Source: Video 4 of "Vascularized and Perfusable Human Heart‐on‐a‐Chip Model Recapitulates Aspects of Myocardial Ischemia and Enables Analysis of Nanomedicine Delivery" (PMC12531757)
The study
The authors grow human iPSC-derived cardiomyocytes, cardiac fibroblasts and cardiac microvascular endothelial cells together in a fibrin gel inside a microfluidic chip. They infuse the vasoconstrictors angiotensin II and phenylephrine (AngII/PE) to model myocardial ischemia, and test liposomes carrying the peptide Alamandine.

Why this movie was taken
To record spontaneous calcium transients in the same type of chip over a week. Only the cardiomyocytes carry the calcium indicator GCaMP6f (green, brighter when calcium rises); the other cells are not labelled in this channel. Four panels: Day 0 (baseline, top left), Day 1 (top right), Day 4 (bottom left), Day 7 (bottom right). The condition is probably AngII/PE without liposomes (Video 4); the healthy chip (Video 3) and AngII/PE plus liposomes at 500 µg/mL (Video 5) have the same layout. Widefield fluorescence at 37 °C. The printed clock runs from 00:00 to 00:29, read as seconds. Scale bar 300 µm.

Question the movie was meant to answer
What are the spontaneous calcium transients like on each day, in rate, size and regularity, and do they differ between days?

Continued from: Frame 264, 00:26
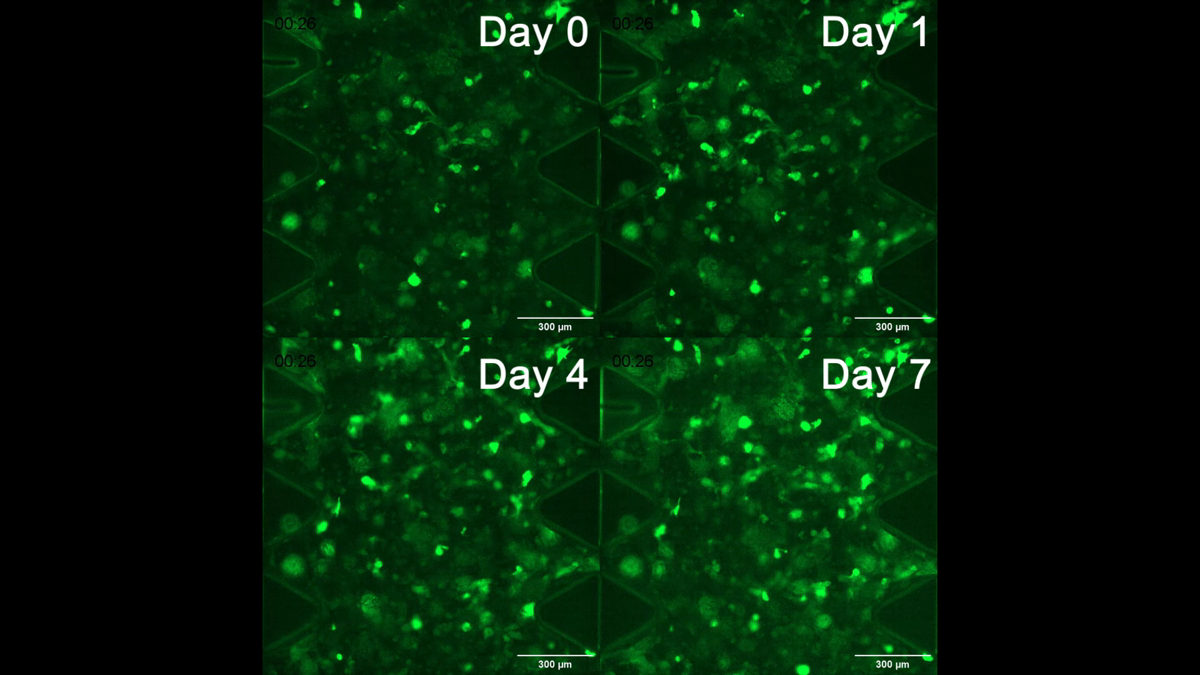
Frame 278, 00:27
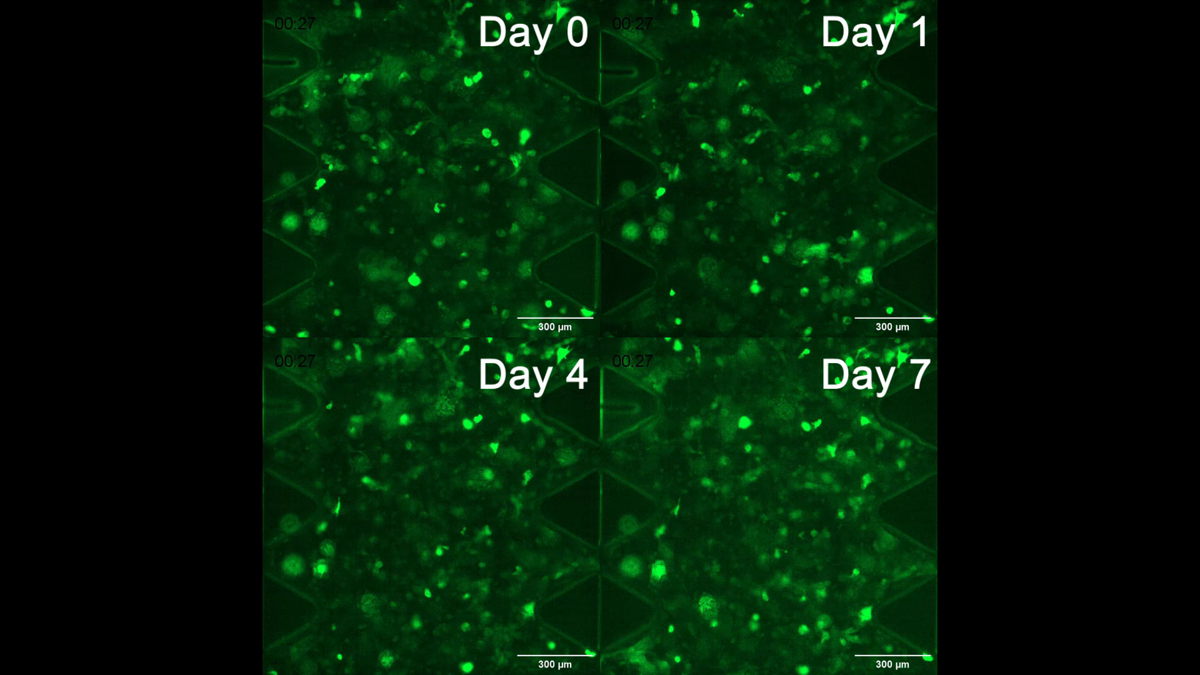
Day 0 cardiomyocytes start another beat from both sides at nearly the same time. A patch below the upper left post rises first, then cells beside the middle left and middle right posts about half a second later, and the upper left group fills in last. The middle right cells now precede the upper left by about 0.4 s, whereas near 22 s they followed it by 0.6 s and earlier fired only as the left relaxed. Two pacemaker regions, cycling near 4.5 and 5 s and weakly coupled at most, fit this steady slide better than one slow relay.

On Day 7, cells below the lower left post fire first, then the neighbouring rounded clump and the textured clump almost together, and later cells by the lower right post, while the upper tissue clears calcium. The textured clump is again 4.2 s from its last firing, so its meeting with the rounded clump, on its 5.6 s cycle, is probably coincidence.

Day 1's centre and left relax as the lower central cluster fires 1.2 s after the group beside the lower right post; near 20 s the two fired together. Day 4 mostly clears calcium, with late firing in the upper textured clump and a rounded clump near the lower left post.

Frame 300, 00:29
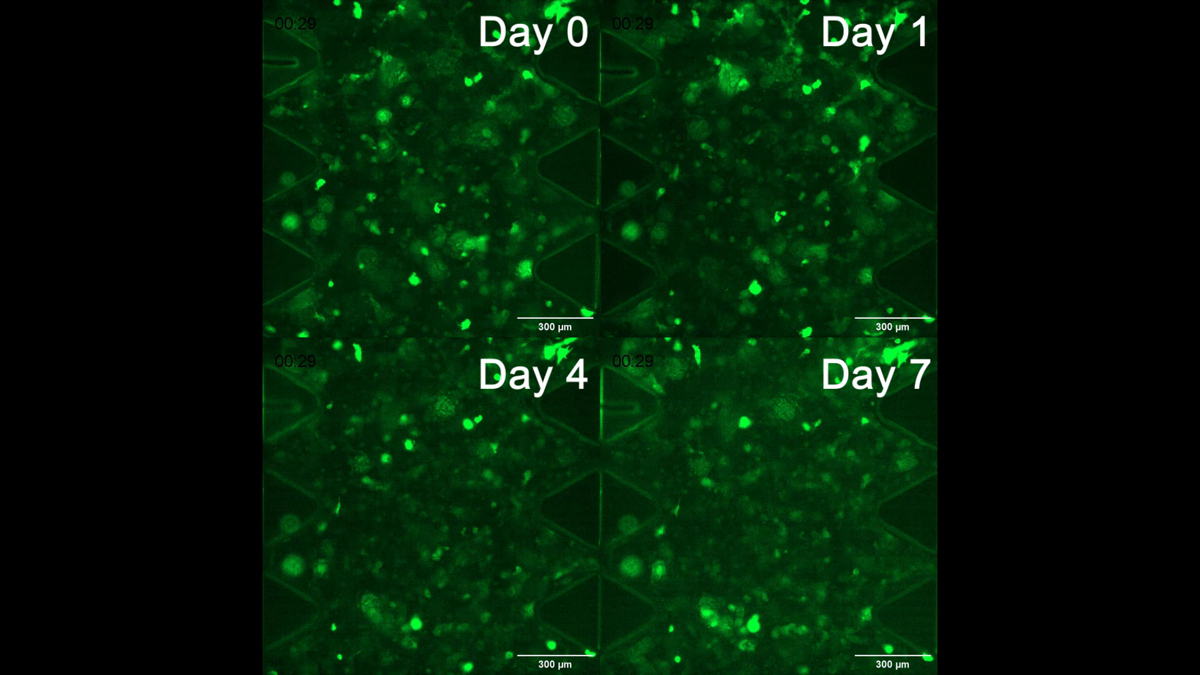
The cardiomyocytes end the recording still firing in regional turns. On Day 0, the cluster beside the lower right post joins while both sides are still high, about 5 s after its last turn. The lower central cluster follows more than a second later, 6 s after its own, so neighbouring patches keep different periods. Day 1's right-hand cells and upper left-of-centre clump restart almost together, about 6 s on, as the lower right group relaxes.

Day 7's upper tissue clears calcium while cells beside the lower textured clump fire, 6.6 s after their last turn and over 2 s after the clump; the upper left stays quiet, in the middle of its long interval. Day 4 mostly relaxes, with late firing in the lower gel.

Over the half minute, each patch beats regularly, but patches differ. The median interval is about 5.2 s on Day 0, 6.2 s on Day 1, 5.8 s on Day 4 and 8.3 s on Day 7, when the upper left and centre fire every 9.3 s beside a right side at 6.3 s. Day 7 is slower and more split in rate, not less regular within a patch, probably because separate pacemakers are weakly coupled. Relative transient size is similar each day, and one chip of unconfirmed condition cannot attribute the slowing to AngII/PE.

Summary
Cardiomyocytes in this gel behave as a mosaic of networks and isolated clumps, each beating at its own steady pace. Each GCaMP6f flash reports calcium entry and probably store release, and each fade, with a half-time of about 1.4–1.8 s, reports clearance. Within a network the firing order and delays repeat from beat to beat, so this is probably true conduction. It is slow: on Day 7 excitation covers about 800 µm in 0.8–1 s, against roughly 9–56 cm/s in confluent iPSC-cardiomyocyte sheets (PMC7844414, PMC9239678). Between networks the lags slide, which a fixed relay would not do.

On Day 0, middle right cells cycle every 4.4 s and the upper left every 5 s; the right slides from nearly 3 s behind the left to slightly ahead by 27 s. On Day 1, the upper and right-post cells (6.2 s), the left and centre (about 6.7 s) and the lower right (about 5.2 s) take turns. On Day 4, the right and upper centre beat every 5.3 s with fixed delays, while the upper left and centre beat every 6.5 s or so, so their lag grows from 1 to over 4 s. On Day 7, the right fires every 6.3 s and the upper left and centre only every 9.3 s (near 4.6, 13.8 and 23.2 s). Rounded, textured clumps keep private rhythms throughout; the lower one on Day 7 fires every 4.2 s.

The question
The movie answers this for rate and regularity. The median interval across active tissue is about 5.2, 6.2, 5.8 and 8.3 s on Days 0, 1, 4 and 7, or roughly 11.5, 10, 10 and 7 beats per minute, so Day 7 is slowest. Regularity within a patch does not worsen: intervals typically vary by 1–5 %, least on Day 7. What widens on Day 7 is the spread between patches. Relative transient size is much the same, with a median rise of 0.51–0.56 of the low level each day, though extra haze on Day 7 may hide a change. Day 1 loses about 1.5 s near 7 s and Day 4 about 1 s at its start; these stretches were left out.

In the two sister chips the median interval ends at 5.5–5.7 s on Day 7, and 60–76 % of active tissue shares one rhythm on every day. Here the share is only 27 % on Day 0 and 41 % on Day 7. Poor coupling therefore precedes any treatment, while the slowing comes later. With one chip per condition and no label, neither can be attributed to AngII/PE.

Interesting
First, Day 7's slowing sits mainly in one network, the left and centre, whose interval goes from about 5 s on Day 0 to 9.3 s while the right goes from 4.4 to 6.3 s. A slower pacemaker in that network is likeliest; block of every other input is less so, because its spacing is even and unmoved by neighbouring beats. I am confident of the pattern, less of the cause. Local pacing at several rates, with an If blocker and receptor antagonists, would test it.

Second, the largest group sharing a rhythm grows from about 27 % to 41 % of active tissue over the week, so connections may be forming even as the rate falls. My confidence is moderate. Connexin-43 staining, a gap-junction blocker and minutes-long recordings would test whether these groups are truly coupled.

Third, some rounded cells stay bright between beats; one near the lower left post changes by about a tenth or less on every day. It could hold raised calcium, be injured, or simply carry more indicator. My confidence is low. A ratiometric calcium dye and a viability stain would distinguish these.

